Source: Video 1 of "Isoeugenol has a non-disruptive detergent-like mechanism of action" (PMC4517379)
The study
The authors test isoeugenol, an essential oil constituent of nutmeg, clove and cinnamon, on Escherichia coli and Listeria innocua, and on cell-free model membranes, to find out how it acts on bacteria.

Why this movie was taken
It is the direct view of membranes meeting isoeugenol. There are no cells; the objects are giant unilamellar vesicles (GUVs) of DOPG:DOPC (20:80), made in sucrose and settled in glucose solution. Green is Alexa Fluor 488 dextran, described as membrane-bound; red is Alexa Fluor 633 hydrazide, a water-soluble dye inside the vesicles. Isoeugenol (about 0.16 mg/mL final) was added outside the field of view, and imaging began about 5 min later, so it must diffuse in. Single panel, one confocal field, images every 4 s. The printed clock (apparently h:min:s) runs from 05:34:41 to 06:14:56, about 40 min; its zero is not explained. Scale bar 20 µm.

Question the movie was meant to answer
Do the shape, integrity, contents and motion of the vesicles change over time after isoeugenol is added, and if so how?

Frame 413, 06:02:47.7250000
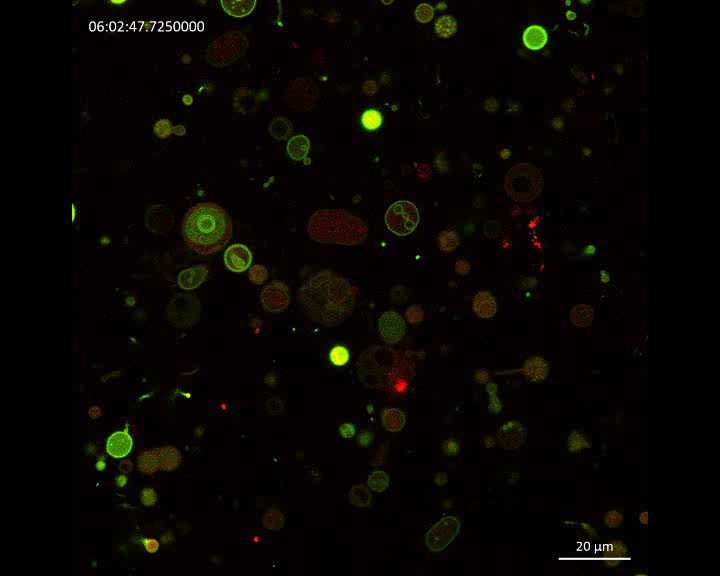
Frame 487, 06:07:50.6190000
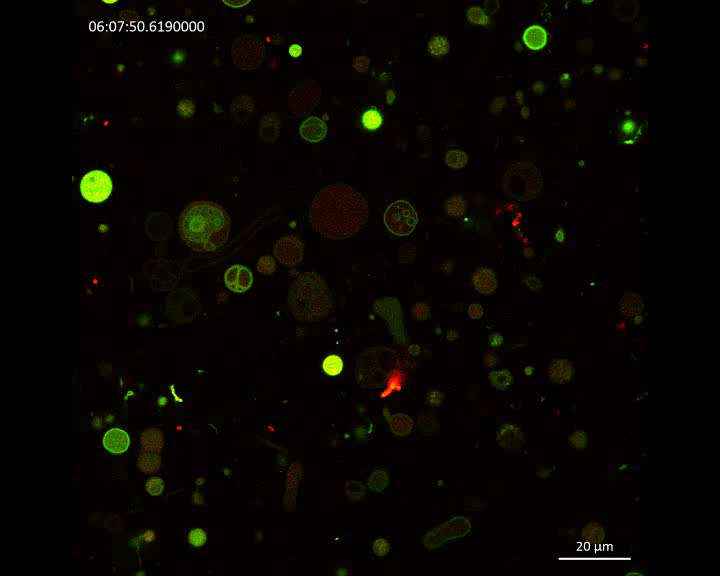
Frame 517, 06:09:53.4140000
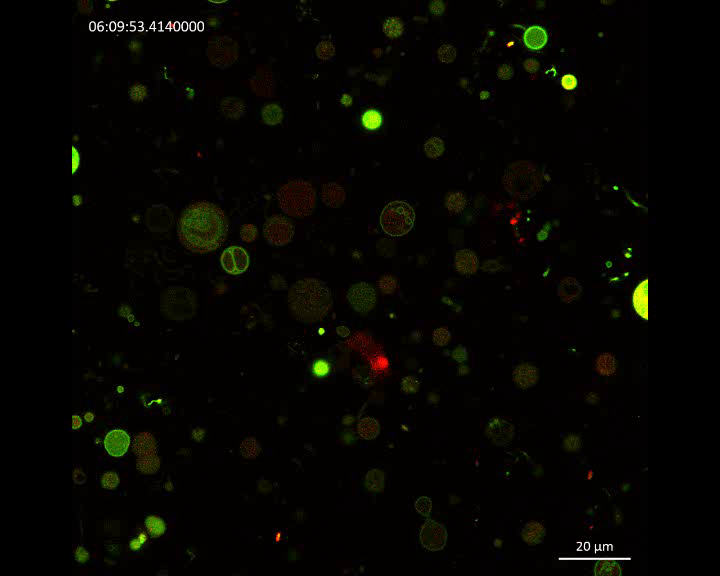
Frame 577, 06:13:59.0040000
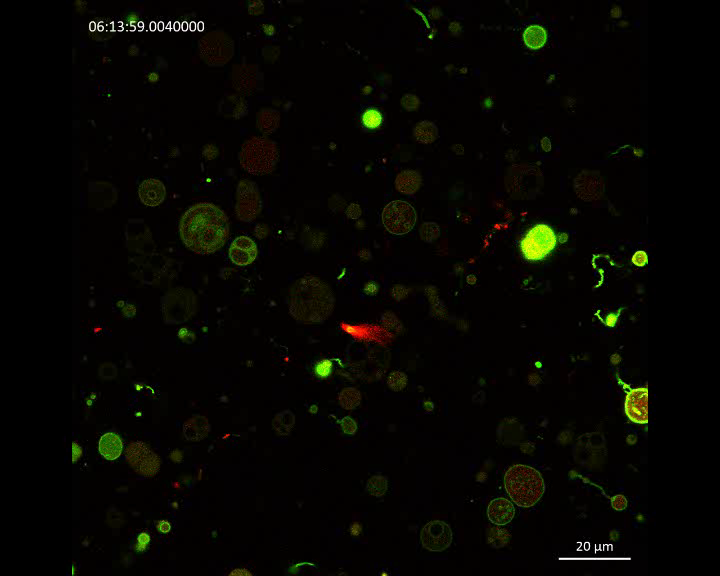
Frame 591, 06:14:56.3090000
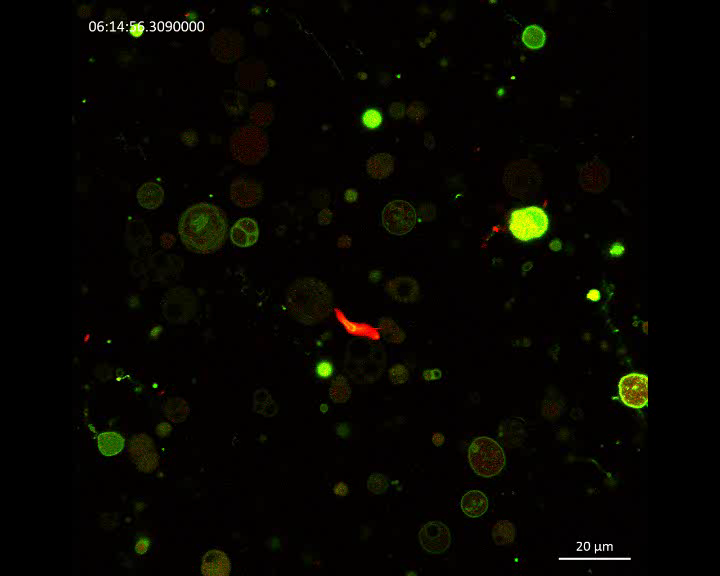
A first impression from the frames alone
Outward lobes reverse into inward folds, the same order in unrelated vesicles. Seen: the bottom vesicle goes from oval to capsule to dumbbell (about frames 487-523), then to a round outline with an inner ring by frame 540; my notes record the tube and open cup in between. The lobed chain earlier became a sphere around a dye-poor pocket. Known: in bilayer shape theory, outward dumbbells are favoured by a relatively larger outer leaflet, and cups by a relatively smaller one. Inference: the leaflet area difference changed sign or relaxed, as if isoeugenol first loaded the outer leaflet and then equalised, or outer-leaflet material was lost. Osmotic shrinkage alone gives slack but does not obviously give this order. The two vesicles switched about 10 min apart, so this is not one simple field-wide signal.

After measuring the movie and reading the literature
Stretched vesicles curl into cups, as already reported
After isoeugenol, four of six membrane bubbles that I followed stretched or formed lobes and then, within about half a minute, folded inward; the paper already describes and arrows this change, two of the six did not do it, and its cause is untested.

No vehicle control, washout, z-stack, leaflet marker or second movie exists here, so the proposed cause cannot be tested. What can be tested is the shape sequence.

In the bottom vesicle it is real. It lengthens from a sphere to a capsule and forms two lobes with a neck at frames 505-518. The neck reopens, a tube is present at 528-533, an open C at 534-535, and a ring from 536 to the end. The pocket has background red while the lumen is about five times brighter, so it holds outside fluid. Dumbbell and cup agree within a few percent in area and volume, but the intervening tube reads 12-22% low in volume, so conservation through the switch is not shown.

I followed six vesicles that stayed visible. Four end by going from outward to inward: the bottom one, the chain, a bright-rimmed vesicle near the top, which the first reader did not cite, and a dim one of unknown history. The top vesicle goes prolate, broad and disc-like, then ringed at 387, and the chain also passes through a broad disc-like outline. Two do not fold in: the red vesicle goes prolate, round, three-lobed, then two-lobed, and the green one becomes round. The chain was also infolded before it lobed outward. Four switches against one is not a significant direction.

The first reader assumed that shapes begin outward. They do not: the top and bottom vesicles show inward folds or tubules in early frames. Fresh electroformed vesicles of this lipid mixture are known to have inward tubes and unequal leaflets (PMC6081385). A return to that preference is at least as good a reading as isoeugenol equalising between leaflets. Some shift in preferred curvature is likely, because the bottom vesicle's reduced volume of about 0.75-0.85 is high for a cup from slack alone.

The source paper reports the core: dumbbells in some cases became invaginated sphero-stomatocytes enclosing outside solution, and Figure 6E-F arrows the dumbbell and a ring at the same place. It also proposes outer-leaflet loading. A prolate-oblate-stomatocyte series is known in fatty-acid vesicles. What is left is detail: the disc stage, which fits a closing cup better than the authors' fusing of tube ends, and the mixed routes. The score is therefore low.

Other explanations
1) First reader: isoeugenol loads the outer leaflet, then equalises or leaves. For: 4 of 6 go out then in; the authors propose outer-leaflet loading. Against: 2 of 6 do not, the chain was infolded first, inward tubules predate elongation; nothing reads isoeugenol or leaflets. 25%.
2) Return to an inward preference that the vesicles already had (lipid or sugar asymmetry). For: same lipid mixture in PMC6081385; early inward folds in 2 of 6. Against: storage may erase the asymmetry; no measure of it here. 30%.
3) Slack alone, with chance jumps between competing shapes. For: in-out-in in the chain, oblate back to lobes in the red vesicle, 4:1 not significant. Against: reduced volume 0.75-0.85 is high for a cup without curvature. 25%. Osmotic volume loss could supply slack; planar sections cannot settle it.
4) Ends of a tube fuse (the authors' wording). For: C in the bottom vesicle. Against: broad disc stage in the top vesicle and chain; pockets move eccentrically as in a narrow-mouthed cup. No z-stack. 10%.
5) Separate inner vesicle drifting into focus. For: small inner structures exist beforehand. Against: dye-free pocket appears as the tube or disc disappears, in 3 tracked cases. 5%.
6) Tilt or focus. Blur is present during switches (383-386, 353-355, 534-535) and could exaggerate the disc; shapes before and after are sharp. 5% for the whole sequence.

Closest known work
Nearest: PMC4517379 (source; passages, Figure 6 and supplement opened): same vesicle, order and end shape. Left over: frame-by-frame path, 4-of-6 count, disc stage.
PMC6081385 (passages opened): electroformed DOPC/DOPG 8:2 vesicles have inward tubes and leaflet asymmetry; same lipids, no isoeugenol, no dumbbell-to-cup sequence in the passages read.
PMC9224789 (review, passages opened): decanoic-acid vesicles go prolate, oblate, stomatocyte, sphere after NaOH; same shape series as the top vesicle, different membrane and trigger.
PMC9878720 (passages opened): curvature sign selects dumbbells or stomatocytes; static shapes from DNA structures.
PMC6096984 (passages opened): photoswitch expands membrane, outward buds retract; returns to a sphere rather than a cup.
Phan 2013, Mavcic 2004 and Morita 2010, cited by the source, were not found or opened.

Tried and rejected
One order for all vesicles: rejected (4 of 6). My own earlier claim of unchanged area and volume: narrowed, since the tube reads 12-22% low in volume and the cup differs by a few percent in both. Repeated frames: none. Linking the dim curling vesicle to the nearby capsule failed; it is out of focus at 503-520. First automatic chain track merged with the red aggregate; replaced by a masked measurement. Some fits merged neighbours or lost a lobe (bottom 412, 420, 424, 520; top 380-381, 383, 560, 576) and are not used. Cup pocket radius 1.34±0.10 um at half-maximum red is probably an underestimate because of blur; a radius near 1.7 um would equalise area with the dumbbell (inference).

